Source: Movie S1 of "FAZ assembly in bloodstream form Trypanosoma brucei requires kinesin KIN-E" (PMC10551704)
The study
The authors deplete KIN-E, a kinesin specific to kinetoplastids, by tetracycline-inducible RNAi in the bloodstream form of this single-celled parasite, and examine the flagellum, its attachment to the cell body, and cell division. In T. brucei the flagellum normally runs along the cell body, held by the flagellum attachment zone.

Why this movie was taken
It is a control, showing a cell of the parental line 90-13, which does not carry the KIN-E RNAi construct, for comparison with films of KIN-E RNAi cells 24 h after induction. It is a single-panel, greyscale, transmitted-light film of a live, unlabelled cell in a glass-bottom dish (Olympus IX71, sCMOS camera). The caption gives one frame every 20 ms, played at 25 frames/s; the methods instead say 20 frames/s, so real timing is uncertain. 400 frames; no clock or scale bar visible in the frames supplied.

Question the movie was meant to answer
How do the flagellum and cell body of a parental cell behave over time?

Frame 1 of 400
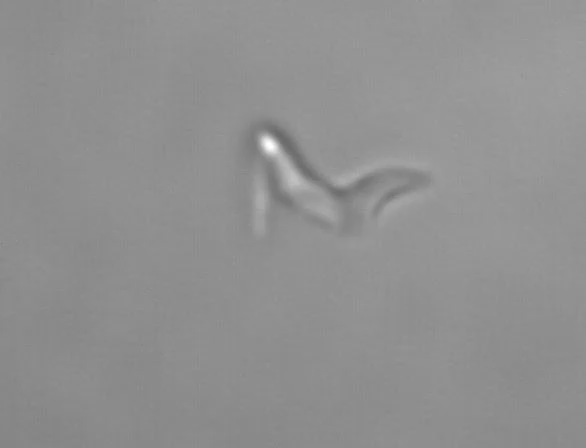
This is a single bloodstream-form trypanosome, a parasite that swims by bending its whole body. Its one flagellum emerges from a pocket near the posterior end and runs forward along the cell, ending in a short free tip beyond the anterior end. Dynein on the axoneme's microtubule doublets drives the beat, with the paraflagellar rod alongside. The flagellum attachment zone fastens the flagellum laterally to a flexible corset of subpellicular microtubules, so each wave also deforms the body. From other work, waves normally start at the flagellar tip and pull the cell forward, with occasional reversals. KIN-E RNAi tests whether this kinesin is needed for that attachment; this parental cell, with KIN-E intact, sets the baseline.

Here the body is caught sharply flexed, with at least one deep bend between its two arms, as expected if flagellar force reaches the cell cortex. A thin process folds back from the narrow, refractile end; it is probably the anterior flagellum, which would make the broader, tapering opposite arm posterior. The bright spot may be body turned along the optical axis rather than an organelle. No loose flagellar loop is evident, but an attached flagellum is hard to resolve without label, and one frame cannot show beat direction or swimming.

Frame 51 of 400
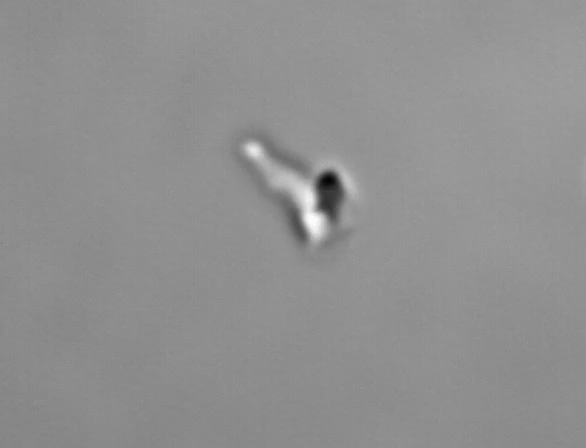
The parasite beats vigorously but barely travels. Over these 50 frames (about 1 s at 20 ms per frame, 2.5 s at 20 frames/s) it bends, straightens and folds again, shifting by less than a tenth of its length. The narrow end changes shape most: it swings out, extends a thin tip by frame 26, and curls into a tight arch by frame 43. From 43 to 47 that arch closes into a loop, runs out along the arm and unrolls at the end, so this bend travels toward the free tip. This strengthens the narrow end's reading as the anterior with the flagellar tip. The broader posterior also swings round and is now folded against mid-body. Bright and dark parts probably lie on opposite sides of focus, suggesting that the cell bends and turns in three dimensions.

Flagellar force, presumably carried through the attachment zone, is therefore deforming the whole cell. The loop is the arm itself, continuous with the body, and no separate loose flagellum is evident. In other work base-to-tip beats accompany reversal and tumbling (PMC3499580), which would fit the small travel; contact with the glass is another possibility.

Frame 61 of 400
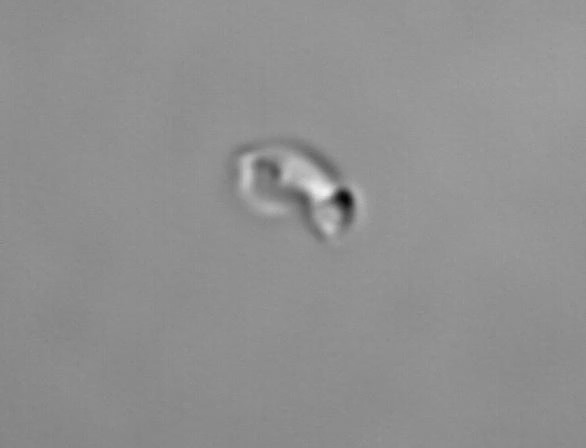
The parasite recoils from an extended posture into a hook at its anterior, while its posterior remains strongly bent. A slender, nearly straight arm is out at frames 53–55, looks shorter at 56 with a bright spot partway along it, and has folded back by frame 58, then opens into the wider curl seen now. The switch from straight to hooked takes about three frames (60 ms at 20 ms per frame, 0.15 s at 20 frames/s), fast enough for dynein-driven bending, although rolling of the cell could supply part of the apparent change. The posterior swings outward at frame 59 and back by frame 61, so both ends move but net travel remains small.

The thin end of the curl is probably the free flagellar tip with the narrow anterior body. The gap it encloses looks like a folded end, not clear detachment: the limb can be followed round the fold as it lengthens from 58 to 61.

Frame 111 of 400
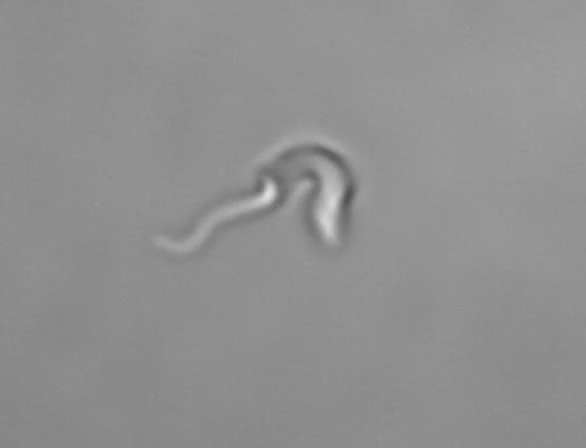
The parasite keeps bending without swimming away, and large bends now repeatedly run outward along its slender anterior arm, which carries the flagellar tip. The arm extends at 69, is a short process beside a tightly curled body at 78, and is long and wavy by 82. A hook at 84–89 shrinks toward the tip; a U-shaped bend near the body at 95–96 reaches the tip by 98–99. Another bend forms where the arm narrows from the body at about 100, is held for several frames, closes into a ring at 107 and runs out by 110. That is base-to-tip travel, the opposite of the forward-swimming beat. In other work such beats are larger, fold the flagellum into hooks and alternate with forward beats in tumbling cells (PMC3499580). The posterior stays near the same spot, perhaps held by weak contact with the glass.

At 86 and 94 the thin strand looks distinct from the thicker body, but the neighbouring frames show one continuous arm curling out of focus. A corner on the broad body at 82–97 and a small projection inside the present arch could be folds, a ridge or a second flagellum; this view cannot decide.

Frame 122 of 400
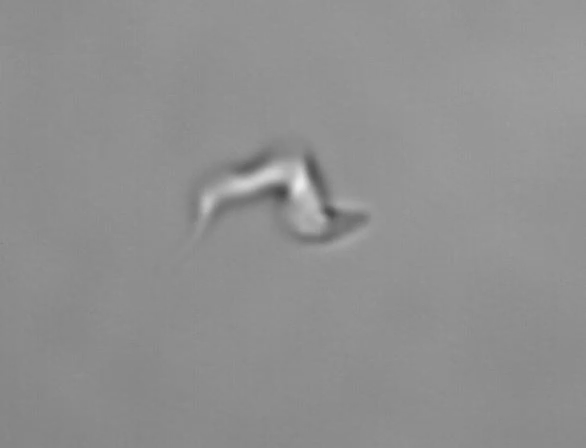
The parasite passes abruptly from an arched posture to a shallow wave, then bends sharply again, driven mainly by its slender end. Within one frame of 111 (20 ms at 20 ms per frame, 0.05 s at 20 frames/s) the posterior has swung outward, and by 113 the long anterior arm is strongly foreshortened. The anterior appears as an isolated dark dot ahead of the body at 114 and a thin process at 115, curls at 118, straightens at 120 and ends in a fine filament now, probably the free flagellar tip. The dot and the bright end at 115–117 suggest that it points along the optical axis, so some apparent shortening is rotation.

From 117 the tapered posterior holds its shape while the mid-body bend sharpens to nearly a right angle. The cell cortex thus bends locally, consistent with axonemal force carried through the attachment zone. Wave direction is unclear in this stretch, and net travel small.

The projection inside the arch at 111 is not seen as a separate process afterwards, but a small spike stands on the outer side of mid-body at 112, so a ridge or fold there is as likely as a second flagellum. No detached loop is resolved.

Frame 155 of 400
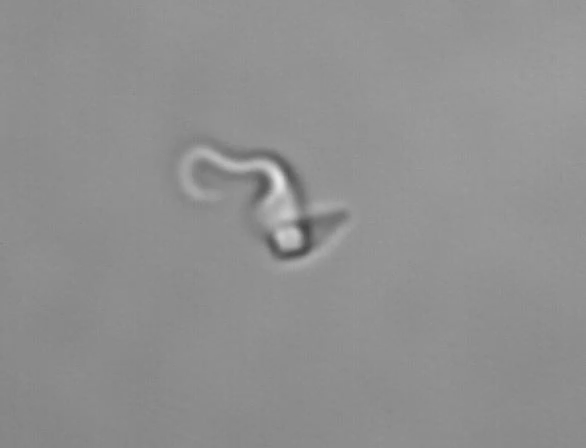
The parasite opens out, then refolds at mid-body while bends run out along its slender anterior. The sharp bend of 122 relaxes by 127, and at 131–134 the cell is nearly extended. By 136 it has bent sharply again, and this bend persists to 145 while the anterior curves, straightens and curves again beyond it. From 145 to 150 the bend then leaves mid-body and travels toward the flagellar tip, where it becomes a tight curl at 149, while an opposite bend and then a new mid-body bend form behind it. This again is base-to-tip travel, with a bend held near the body before it is released; the thin arm is probably more flexible than the thicker body.

The posterior is not a simple taper: it looks forked from about 135 to 147 and is a wedge at 149. Rolling of a broad, folded body could explain this; a late-dividing cell would be expected to show a second anterior arm, and none is seen. The sinuous ridge along this half at 133 may be attached flagellum or a fold edge. The anterior arm, now an open hook, stays continuous with the body, with no clear detached loop. Net travel remains small.

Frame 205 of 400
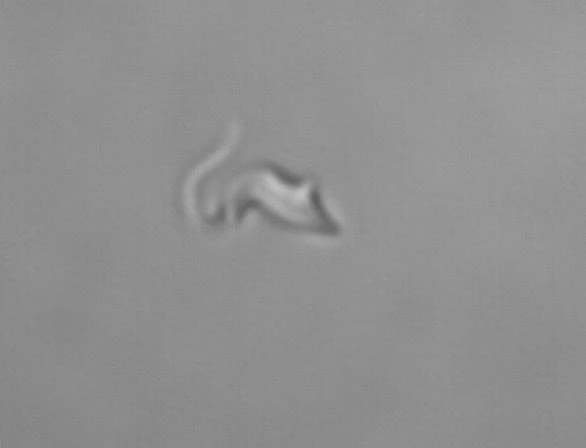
The parasite's slender anterior keeps beating through all three dimensions while its posterior alternately extends and folds. The anterior uncurls from the hook at 155, forms a peaked bend at 163–172 and carries opposite bends at 180–181. From 182 to 190 the peak lies progressively farther out, with the folded-back tip shortening until the arm is straight at 191: another bend running from body to tip. The narrow strand beside the anterior at 188 is therefore the flagellar tip folded back, not a loop. At 197 the anterior is a short piece with a bright end, seemingly separated from the body, but by 205 it is long again and joined through a blurred U-bend. The gap is better explained by the arm passing along the optical axis than by detachment.

The posterior is tucked at 160, a long taper at 163–168, turned again from 172, and a pointed taper now, so its earlier blunt corners were largely folding and rolling.

A dark projection recurs from 163 to 188 where the slender arm meets the broad body. A persistent body ridge, a repeated fold or a new flagellum tip in a dividing cell are all possible. Net travel remains small.

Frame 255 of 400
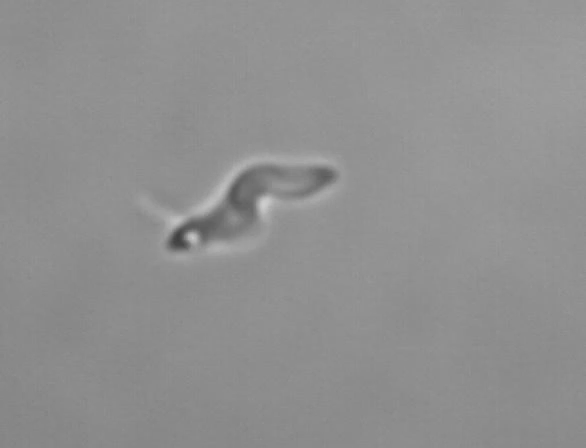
The parasite coils its anterior tightly, then opens into its clearest extended posture so far, and flagellar bending is now visible along the body as well as in the slender arm. A bend that forms at the arm–body junction at 214 deepens, closes into a ring at 218–220 and runs out to the tip by 224–225, as the body folds at 222. The arm is then long and nearly straight at 229–230. The cell contracts at 231–237 and re-extends in one frame at 238. From 238 to 242 a dark, sinuous band with successive opposite bends runs within the body outline toward the anterior arm. This is probably the attached flagellum with the cortex it deforms, although the edge of a twisted body could look similar. It supports lateral attachment in this parental cell.

The anterior hooks at 239–240, forms a ring at 244, stands upright at 247, and now shows only a thin filament beyond a rounded end with a bright spot, probably because the arm turns along the optical axis.

The posterior again has two corners at 243–247 but one smooth taper now, favouring folding over a dividing end. The projection at the arm–body junction returns at 230 but remains unresolved. Net travel is still small.

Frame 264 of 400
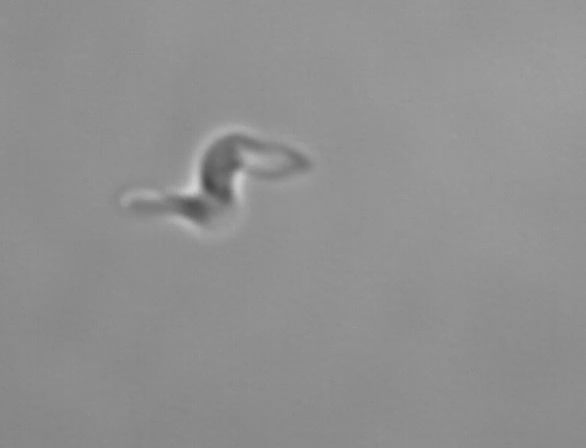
The parasite refolds its anterior and deepens its mid-body bend while the posterior keeps one smooth taper. The thin filament of 255 becomes a short, bright-tipped process rising from the bent anterior at 257, shrinks toward the body at 258 and merges into a small dark loop or knob at 259–261. The anterior then stretches into a slender arm by 264. The rounded end of 255 was therefore probably a tight, moving bend with the flagellar tip beyond it, and the process's disappearance argues against a persistent detached loop. A bright line beside the present arm may be the tip folded back or just its out-of-focus edge.

The mid-body meanwhile turns steadily more upright over these nine frames (0.18 s at 20 ms per frame, 0.45 s at 20 frames/s), more slowly than the anterior reshapes. A stiffer, thicker cortex responding to attached-flagellum force would fit, though rolling could contribute. The whole cell shifts toward its anterior side at the last step, but net travel remains small.

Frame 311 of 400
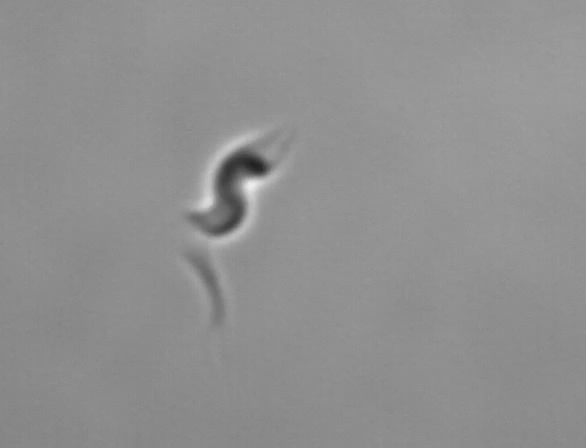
The parasite almost stops changing shape, then reorients by roughly a quarter turn as beating resumes. From about 267 to 278 it holds a compact posture with the anterior as a dark spot, probably end-on, and changes least of anywhere so far, about a third of its usual change between frames. A brief arrest of the beat, or a cell seen down an axis where bending hardly shows, would both explain this. The anterior curls at 280 and forms a smooth crook continuous with the body at 287. By 295 the long axis has turned, and at 303 the body is a broad crescent with the arm trailing from it. Now the mid-body is a tight S, so opposite bends coexist in the thick cell cortex, as expected if attached-flagellum force reaches it.

The posterior swings and leaves focus at 284–289 and again now, which weakens my suggestion that it is held to the glass. The gap before the anterior arm probably reflects a bend out of focus, not detachment.

At 296–298 and 302–304 the arm shows two strands that cross, with a single arm between at 299–301. These are probably the two edges of a twisted, flattened body, or body edge and flagellum; a new flagellum tip is not excluded. Net travel is small, so beating here mainly turns the cell.

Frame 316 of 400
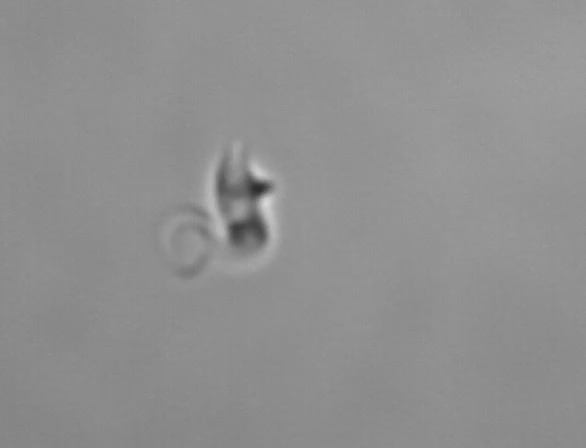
The parasite throws its anterior arm from a shallow wave into a nearly closed coil while its thicker body pulls out of the S more gradually. The arm swings toward the body at 312 and carries two gentle opposite bends at 313. It curls back on itself by 314 and forms a tight ring at 315, which looks wider and fainter now, probably from defocus. Most of this change takes one or two frames (20–40 ms at 20 ms per frame, 0.05–0.1 s at 20 frames/s), as fast dynein-driven bending would allow. A helical coil seen near its axis is likely, with rotation contributing.

At 312–313 the arm nearly meets the forked end of the body, supporting my reading that the gap at 311 was a defocused bend. The ring is therefore probably coiled anterior with its flagellum, although a loose flagellar loop cannot be excluded.

The dark end of the S becomes a pointed projection by 313 and persists; it could be a folded posterior tip, a ridge or a second cell end.

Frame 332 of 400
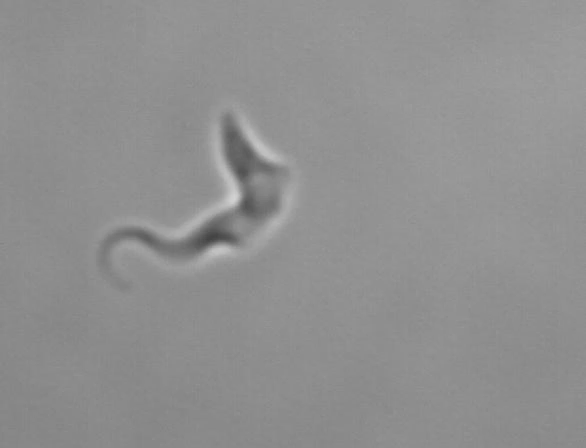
The parasite uncoils its anterior and sends a large bend along it, while the thicker body rocks but keeps one broad fold. The ring of 316 opens by 317–319 into an arm continuous with the body, so it was coiled anterior plus flagellum. At 322 a new arch stands where the arm leaves the body; it is held for about three frames and then moves outward in every clear view, reaching the flagellar tip at 329–332 and covering about a third of the cell's length. It can be followed through successive frames, so this is base-to-tip propagation, the direction linked in other work to reversals and turning (PMC3499580). The whole passage takes about ten frames (0.2 s at 20 ms per frame, 0.5 s at 20 frames/s). The thin tip beyond the arch flicks faster than this, and its beats could still be missed between frames.

The posterior tilts over at 317–321, stands up at 322–326, tilts again at 327–329 and then extends as a clean taper. The pointed projection stays on the outer side of the fold and shrinks to a low corner by 332. That favours a cortical ridge or fold seen edge-on, but a forming second cell end is not excluded.

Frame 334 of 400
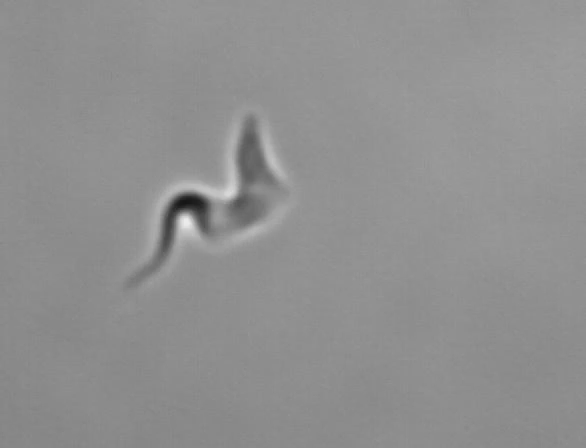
The parasite builds a new bend where its anterior narrows from the body, while the older bend runs out at the flagellar tip. At 332 the new bend is only a notch on one side of the body; it deepens at 333 and is a sharp arch now. Over the same frames the tip curl opens and straightens, and the opposite bend between them lies closer to the tip each time. Successive bends thus start near the body and leave at the tip, a base-to-tip, reversal-type sequence, although if the film ran at 20 frames/s faster beats could be missed in between.

The arch involves the tapering body as well as the thin arm, as expected if the attached axoneme bends the cortex. Its gap lies on the bend's concave side, so it does not indicate detachment.

The posterior barely changes until 333, then turns upright as the mid-body fold tightens, perhaps in reaction to the anterior swing. The outer corner persists, still unresolved between a fold and a second cell end.

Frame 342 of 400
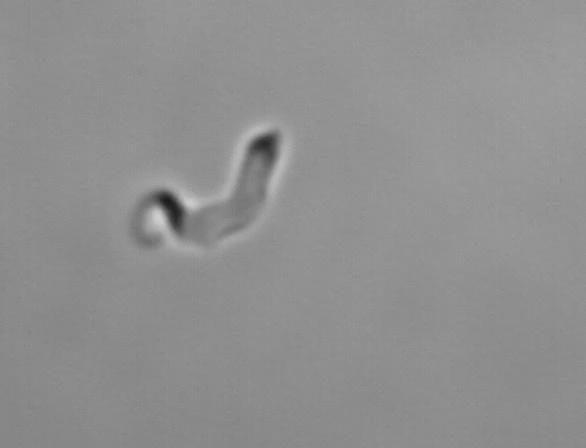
The parasite holds a sharp bend where its anterior joins the body while the flagellum beyond keeps beating, then releases it outward as the whole anterior coils. From 334 to 338 the arch stays nearly in place and tightens as the distal arm shortens, hooks at its tip and straightens. At 339 the arm sweeps back beside the body; at 340–341 it is compressed into a ring with two dark spots, probably segments along the optical axis, and now the bend lies farther out and opens into a hook. The bend at 322–332 likewise lingered near the body before running out, so base-to-tip travel here seems to include a pause. Distal and proximal axoneme may bend partly independently, or the body-bearing region may simply resist longer.

The thicker body changes more smoothly, its acute fold relaxing into a broad crescent, consistent with a stiffer cortex. The outer corner flattens and is gone by 341, favouring a fold over a second cell end, while the posterior tip turns blunt, probably by rolling. The anterior remains continuous with the body, with no clear detached loop.

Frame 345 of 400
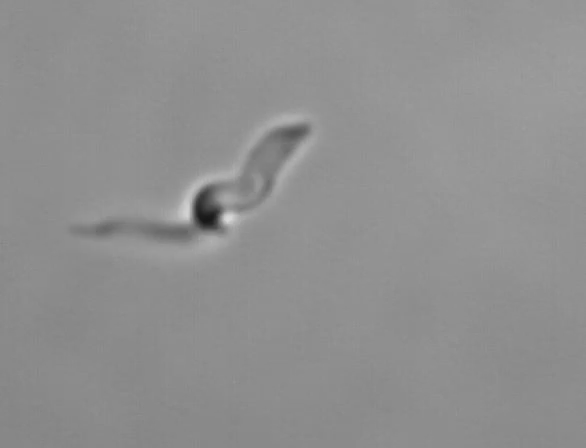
The parasite straightens its anterior and extends, then builds a new sharp bend in the thicker body just behind it. The hook of 342 opens to an arc at 343 and a shallow wave by 344, and the remaining dark bend shifts toward the flagellar tip. Meanwhile a mid-body bend appears at 344 and tightens to a dark, nearly closed curl now. An old bend running out as a new one forms behind it repeats the base-to-tip pattern of 322–342, though uncoiling and rolling may contribute over so few frames. The cell's long axis is again close to the direction it had before its quarter turn, so that reorientation was largely undone.

The outer corner returns at 343 as a small projection and is drawn into the new bend, probably as cortex pinched by twisting; its recurrence near the same place still leaves a new flagellum tip possible. A fine curved line runs from the bend along the body edge, perhaps the attached flagellum winding around the cell. The arm remains joined through the curl, with no clear detached loop. The posterior changes from blunt to pointed, again suggesting rolling.

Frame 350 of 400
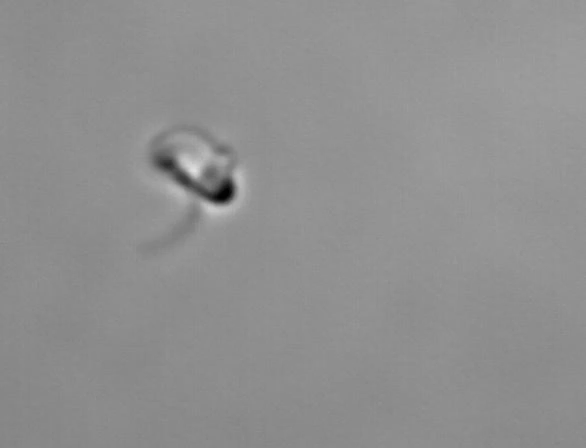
The parasite holds its mid-body curl while the anterior turns out of the focal plane, then the bending reaches the posterior and the whole cell folds up. Within one frame of 345 the long arm becomes a short stalk ending in a dark knob, probably the flagellar tip or a tight bend seen along the optical axis. The wedge-shaped posterior barely changes until 348, but a dark hook appears in it at 349, and by 350 the taper is lost in a compact fold. This late, abrupt posterior change fits a stiff cortex yielding to flagellar force, though rolling probably contributes.

The hook forms close to the fine curved line seen since 345, supporting that line as attached flagellum or the cortical ridge it bends. The bend's appearance farther back could reflect tip-to-base travel or a new proximal bend, so direction remains open.

The thin arc around a bright gap is probably the edge of the coiled body; a flagellar loop cannot be excluded. The faint arm is now defocused.

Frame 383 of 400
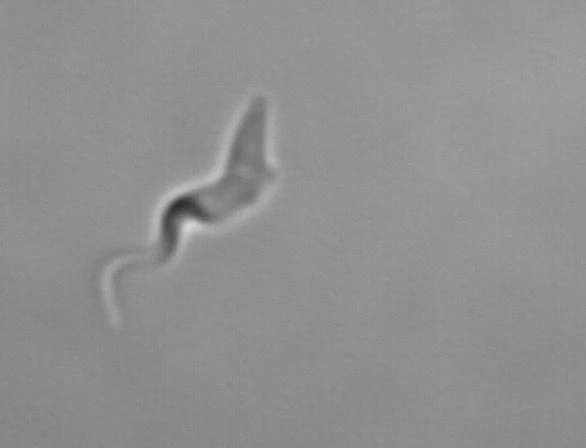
The parasite unfolds from its compact coil into an extended posture, with flagellar bends again running from the body into the slender anterior. At 354–355 the anterior is a tight ring and the posterior wedge looks almost cut off, but the ring opens outward, a faint bridge joins the parts, and from 359 to 364 the cell is one continuous, wavy body, so the gap was a bend out of focus. The dark sinuous band at 359–363 and the sharp S now both bend the cell outline with them, supporting lateral attachment of the flagellum.

From 365 to 373 two strands bound a bright strip. They cross at a node at 367–369, as the two edges of a twisted, flattened body would; body edge plus attached flagellum is also possible. At 374–375 and 379–381 thin strands fold under the anterior, at 379 outlining a small loop, then by 382 a single arm with one thin tip uncurls from the same place. These are probably the free anterior arm folded back, though a brief local separation cannot be excluded.

The posterior alternates between a taper and a dark, end-on knob (374, 379–380). A small outer corner is present at 377–378 and 383, so a ridge or new flagellum tip remains possible beside a mere fold. Net travel is still small.

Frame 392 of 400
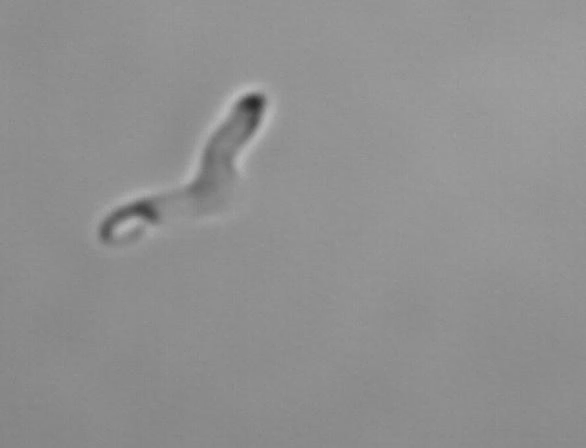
The parasite holds a tight anterior hook while the flagellar tip keeps moving, then the bend is carried out toward the tip. The sharp bend of 383, which lies on the tapering body, becomes a hook by 385, with the thin tip swept back beside the body. The hook barely changes through 387, yet the tip fades and reappears pointing away from the cell, so distal axoneme again seems to beat partly independently of the stiffer, body-bearing region. The hook then opens at 389, closes into a ring at 390–391 and is a flattened loop near the end of the arm now. As at 322–342, a bend made near the body lingers and then leaves toward the tip, the base-to-tip direction. It remains continuous with the body, arguing against a detached loop.

The mid-body fold sharpens by 389, then relaxes. The outer corner becomes the end of a fine edge line at 385–387, a dark streak inside the posterior outline at 388–389, and a wavy line along it at 390–391. This favours a cortical ridge or attached flagellum over a second cell end, although a short new flagellum is not excluded. The posterior turns dark and blunt now, probably tilting along the optical axis. Net travel remains small.

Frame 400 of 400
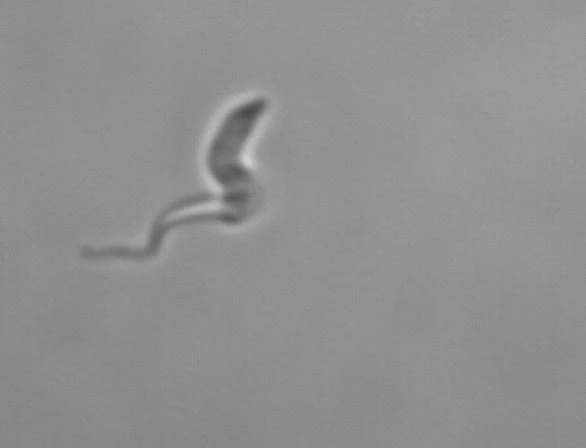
The parasite uncoils its anterior, extends, and then carries alternating bends through both body and flagellum. The hook of 392 straightens within a frame, and by 395 a slender wavy arm meets the body at roughly a right angle. At 396–397 mid-body and arm form one unbroken S-shaped band that flexes together, again supporting lateral attachment, while the posterior stays a taper that only tilts. Wave direction is unclear in these last frames.

At 398–400 two strands bound a widening bright strip between mid-body and arm, then meet at a bend before a single thin tip. They are probably the flagellum and narrow body, or two edges of a twisted body, as in earlier paired strands. A short flagellar gap or a second, new flagellum is not excluded, but the same region was one band at 397.

Over the film this parental cell beats vigorously, its body bending with the flagellum and many large bends running from body to tip, yet it drifts by only about two-fifths of its length, mostly in the direction its anterior first faced. No persistent detached loop is shown, which is the baseline for KIN-E depletion.

